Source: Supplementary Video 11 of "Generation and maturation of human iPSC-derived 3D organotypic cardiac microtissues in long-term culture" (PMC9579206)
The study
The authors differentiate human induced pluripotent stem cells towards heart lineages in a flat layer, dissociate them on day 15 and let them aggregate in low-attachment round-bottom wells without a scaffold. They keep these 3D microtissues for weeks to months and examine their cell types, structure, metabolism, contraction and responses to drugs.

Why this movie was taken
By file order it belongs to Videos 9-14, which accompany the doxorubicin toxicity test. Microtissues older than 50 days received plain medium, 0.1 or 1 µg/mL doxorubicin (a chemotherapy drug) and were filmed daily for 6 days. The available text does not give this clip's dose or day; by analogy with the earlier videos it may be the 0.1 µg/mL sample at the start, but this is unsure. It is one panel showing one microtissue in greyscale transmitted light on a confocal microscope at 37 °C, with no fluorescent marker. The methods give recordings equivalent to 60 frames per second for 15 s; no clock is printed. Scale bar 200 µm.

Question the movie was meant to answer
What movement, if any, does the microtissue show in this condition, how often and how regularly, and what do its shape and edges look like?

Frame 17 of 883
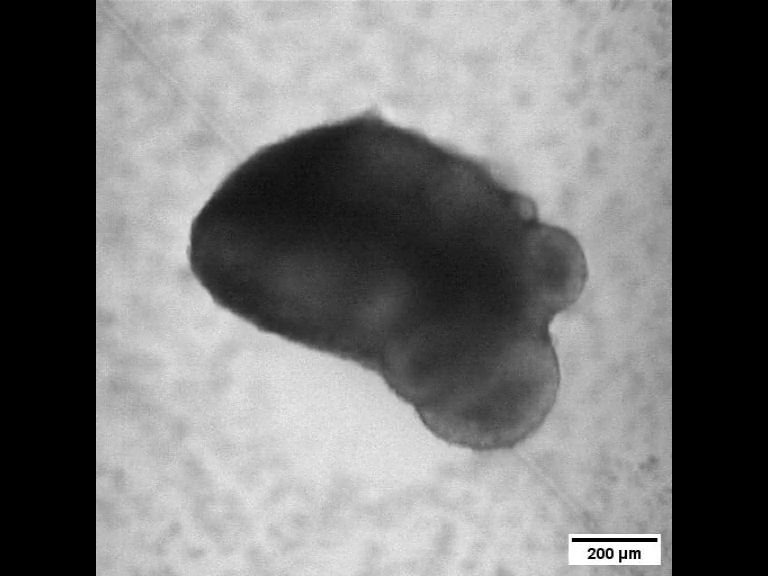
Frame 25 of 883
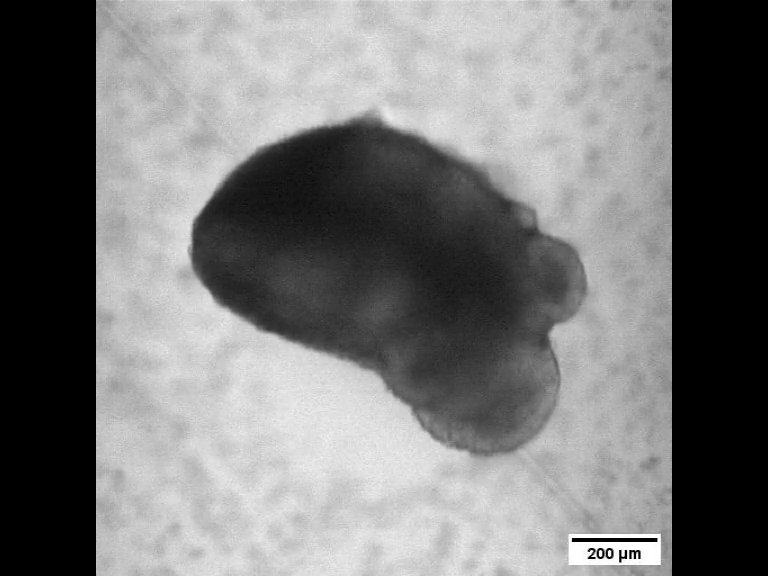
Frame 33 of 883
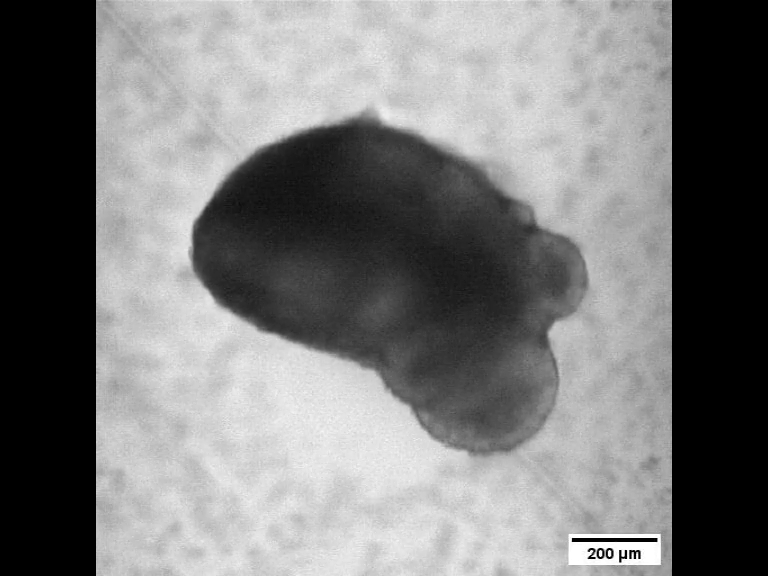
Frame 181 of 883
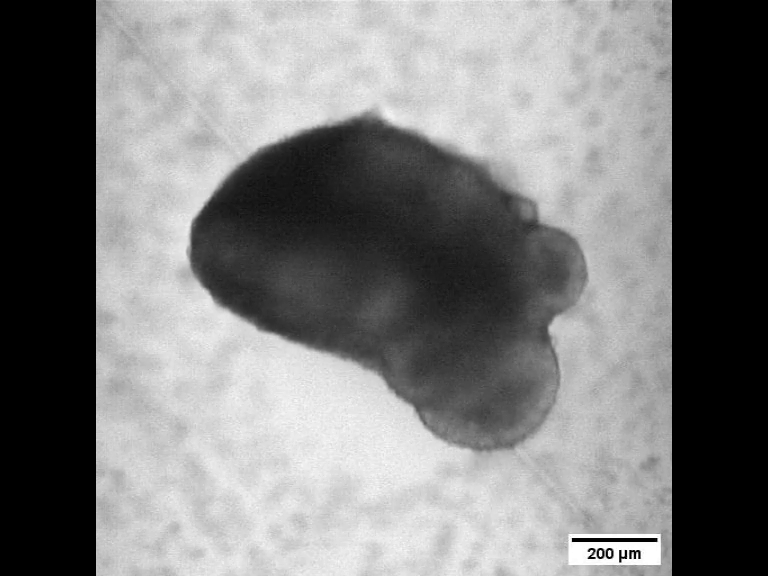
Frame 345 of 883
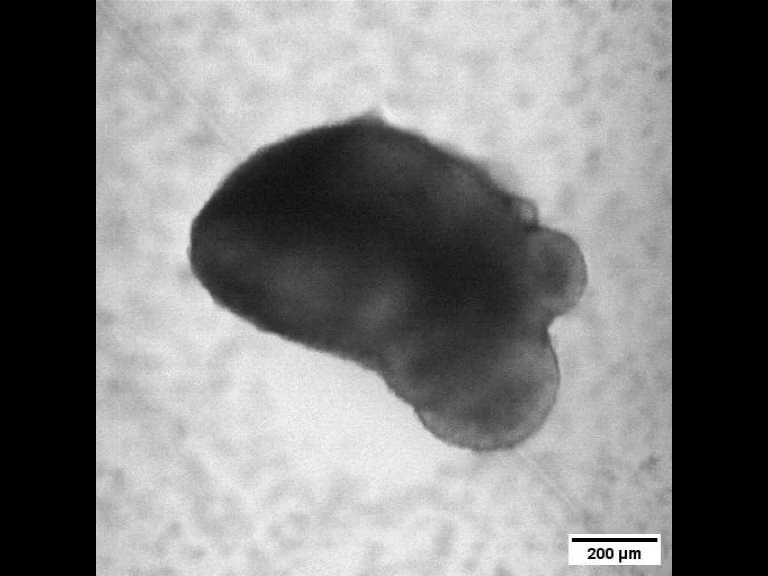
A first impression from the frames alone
Each beat drives the lobes up and then past rest in the opposite direction, which simple elastic recoil does not easily explain. Seen: in all 27 cycles the kymograph of the small lobe shows a fast rise, a slower fall to a trough below the resting line, then recovery. My notes put the rise at about 20 µm and the trough about 13 µm below rest, with the flank projection still displaced at the trough. Established: at this size and speed in watery medium, viscous forces are at least comparable to inertia, and soft tissue is heavily damped, so a free swing this far past rest is not expected. Inference: a second force probably pulls the lobes down. This could be a later-shortening muscle region on another side of the body, the main body reaching peak force after a quick early region, or the tissue rocking on the curved well floor. If muscular, the tissue would have two regions working in succession within one beat, perhaps with different twitch kinetics (atrial-like and ventricular-like).

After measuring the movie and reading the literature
Beating heart tissue bends, then tips past rest
In one lab-grown human heart tissue, all 25 beats measured bent the lobes upward and then carried the small lobe past its resting place while the main body tilted about 1.3 degrees nearly as a block; the cause of the tilt was not observed.

What is missing comes first. The cause of the second swing is untested: there is no side view, calcium or voltage imaging, or restrained tissue. Regional rotation was measured in one tissue only.

The overshoot itself is real. The supplement names this clip as the 1 µg/mL doxorubicin tissue on day 0, before treatment. In 25 of 25 beats measured the small lobe rises about 19 µm, falls about 15 µm below rest and creeps back. The bud and large lobe overshoot only 5 and 3 µm. The projection is back at rest by the trough, contrary to the first reader; the flank further left is still displaced.

The reader was right that this is not elastic ringing, since so large an overshoot would be followed by a second upswing and none is seen. A second opposing muscle is less well supported. During the upstroke the tissue bends: the left body turns about 1 degree one way, the right body and lobes 2-2.7 degrees the other. At the trough all three body regions have turned the same way by 1.3-1.45 degrees and the bend is gone. That rotation predicts a small-lobe drop of 13.4 µm; 13.6 is observed. Lobe radii do not shrink.

Several measurements go against a simple block tilt. The prediction fails for the other lobe (8.5 versus 3.1 µm) and misses the small lobe by 3-6 µm midway through the downswing. Body rotation keeps growing while the bend is released, and a one-pulse passive model explains only 90-92% of the trace. The left flank starts about 50 ms late and right-body stretch peaks late. The whole outline moves rigidly in the opposite phase in 1 of 3 overshooting movies.

Two of five other movies overshoot: the day 6 control clearly, the 0.1 µg/mL day 6 tissue weakly. The day 0 control, the 1 µg/mL day 6 tissue and a slow control do not. An effect present in some tissues and days suits shape and resting posture, but that is inference.

I favour one bending contraction followed by tilting and resettling (about 60%) over two successive muscle regions (about 25%). Atrial-like versus ventricular-like kinetics are untested; the paper's MYL2 and MYL7 staining is of other tissue.

In the passages and figures opened, the paper gives rates and unsigned traces. Its tool, MUSCLEMOTION, is described by its authors as lacking direction. For this movie an unsigned difference gives two humps per beat, so a second hump need not be a second contraction.

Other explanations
1) Two muscle regions shortening in succession (about 25%). FOR: left flank starts about 3 frames (50 ms) late; right-body horizontal stretch peaks near phase 20 rather than 15; two motion components hold 82% and 16% of contour variance; body rotation grows during release; the paper stains distinct MYL2/MYL7 regions in other tissues. AGAINST: body bend is zero at the trough, lobes not flexed down, no lobe shortening. A slow region in the opaque body or out of plane is not excluded. 2) Out-of-plane rocking or focus change as the main cause (about 11%; may accompany tilting). FOR: small-lobe edge softens from about 13.4 to 12.5 late in the beat; left-body stretch of 4.6% could be tilt out of plane. AGAINST: constant lobe radius and coherent in-plane body rotation. 3) Free inertial swing (about 3%). AGAINST: an overshoot of about 80% would ring; one trough and monotonic return are seen. 4) Stage or camera artefact (under 1%). AGAINST: locked to the beat, differs between regions, and absent in Videos 3, 9 and 14 by the same measurement.

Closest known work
Nearest opened: PMC5805275 (MUSCLEMOTION, passages), the tool the source used. Same: brightfield motion analysis of cardiac organoids; it states that it lacks vector orientation, so contraction direction is hard to assess. Different: no bend-then-tilt overshoot in the passages read. PMC10799933 (passages opened): compares motion tracking in cells and cardioids and mentions samples with weak or no attachment; no such overshoot in passages read. PMC7471119 (passages opened): mouse heart organoids with separate Mlc2a/Mlc2v parts and motion vectors; anatomy for the rival, no successive opposing swing found. PMC6895104 (search result only, a check, not opened): strain and synchrony in beating cardiomyocyte tissue. Left as new: only the measured two-step motion, by region in 1 tissue and by outline overshoot in 2 of 5 others; body motion contaminating unsigned traces follows from the known limit of the tool.

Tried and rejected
Affine fits gave apparent lobe compression at the trough (small lobe area -6.7%, large -2.8%), which would favour late lobe shortening; circle fits to the free edges did not reproduce it, so I read it as an overlap or fitting effect, though this is a judgement between two methods. Dense optical flow bled into the background and gave no numbers used here. Whole-outline rigid fits failed for Videos 11 and 13, so the rigid claim is limited to the body of Video 11 and the outline of Video 12. The first overshoot run gave undefined values for Video 9 and a wrong period for Video 3; both were redone. The one-pulse-plus-lag model is a rough sufficiency check only. Not run: regional rotation in Videos 12 and 13, because the call limit was reached; Videos 1, 2, 4-8 and 10 were not opened.

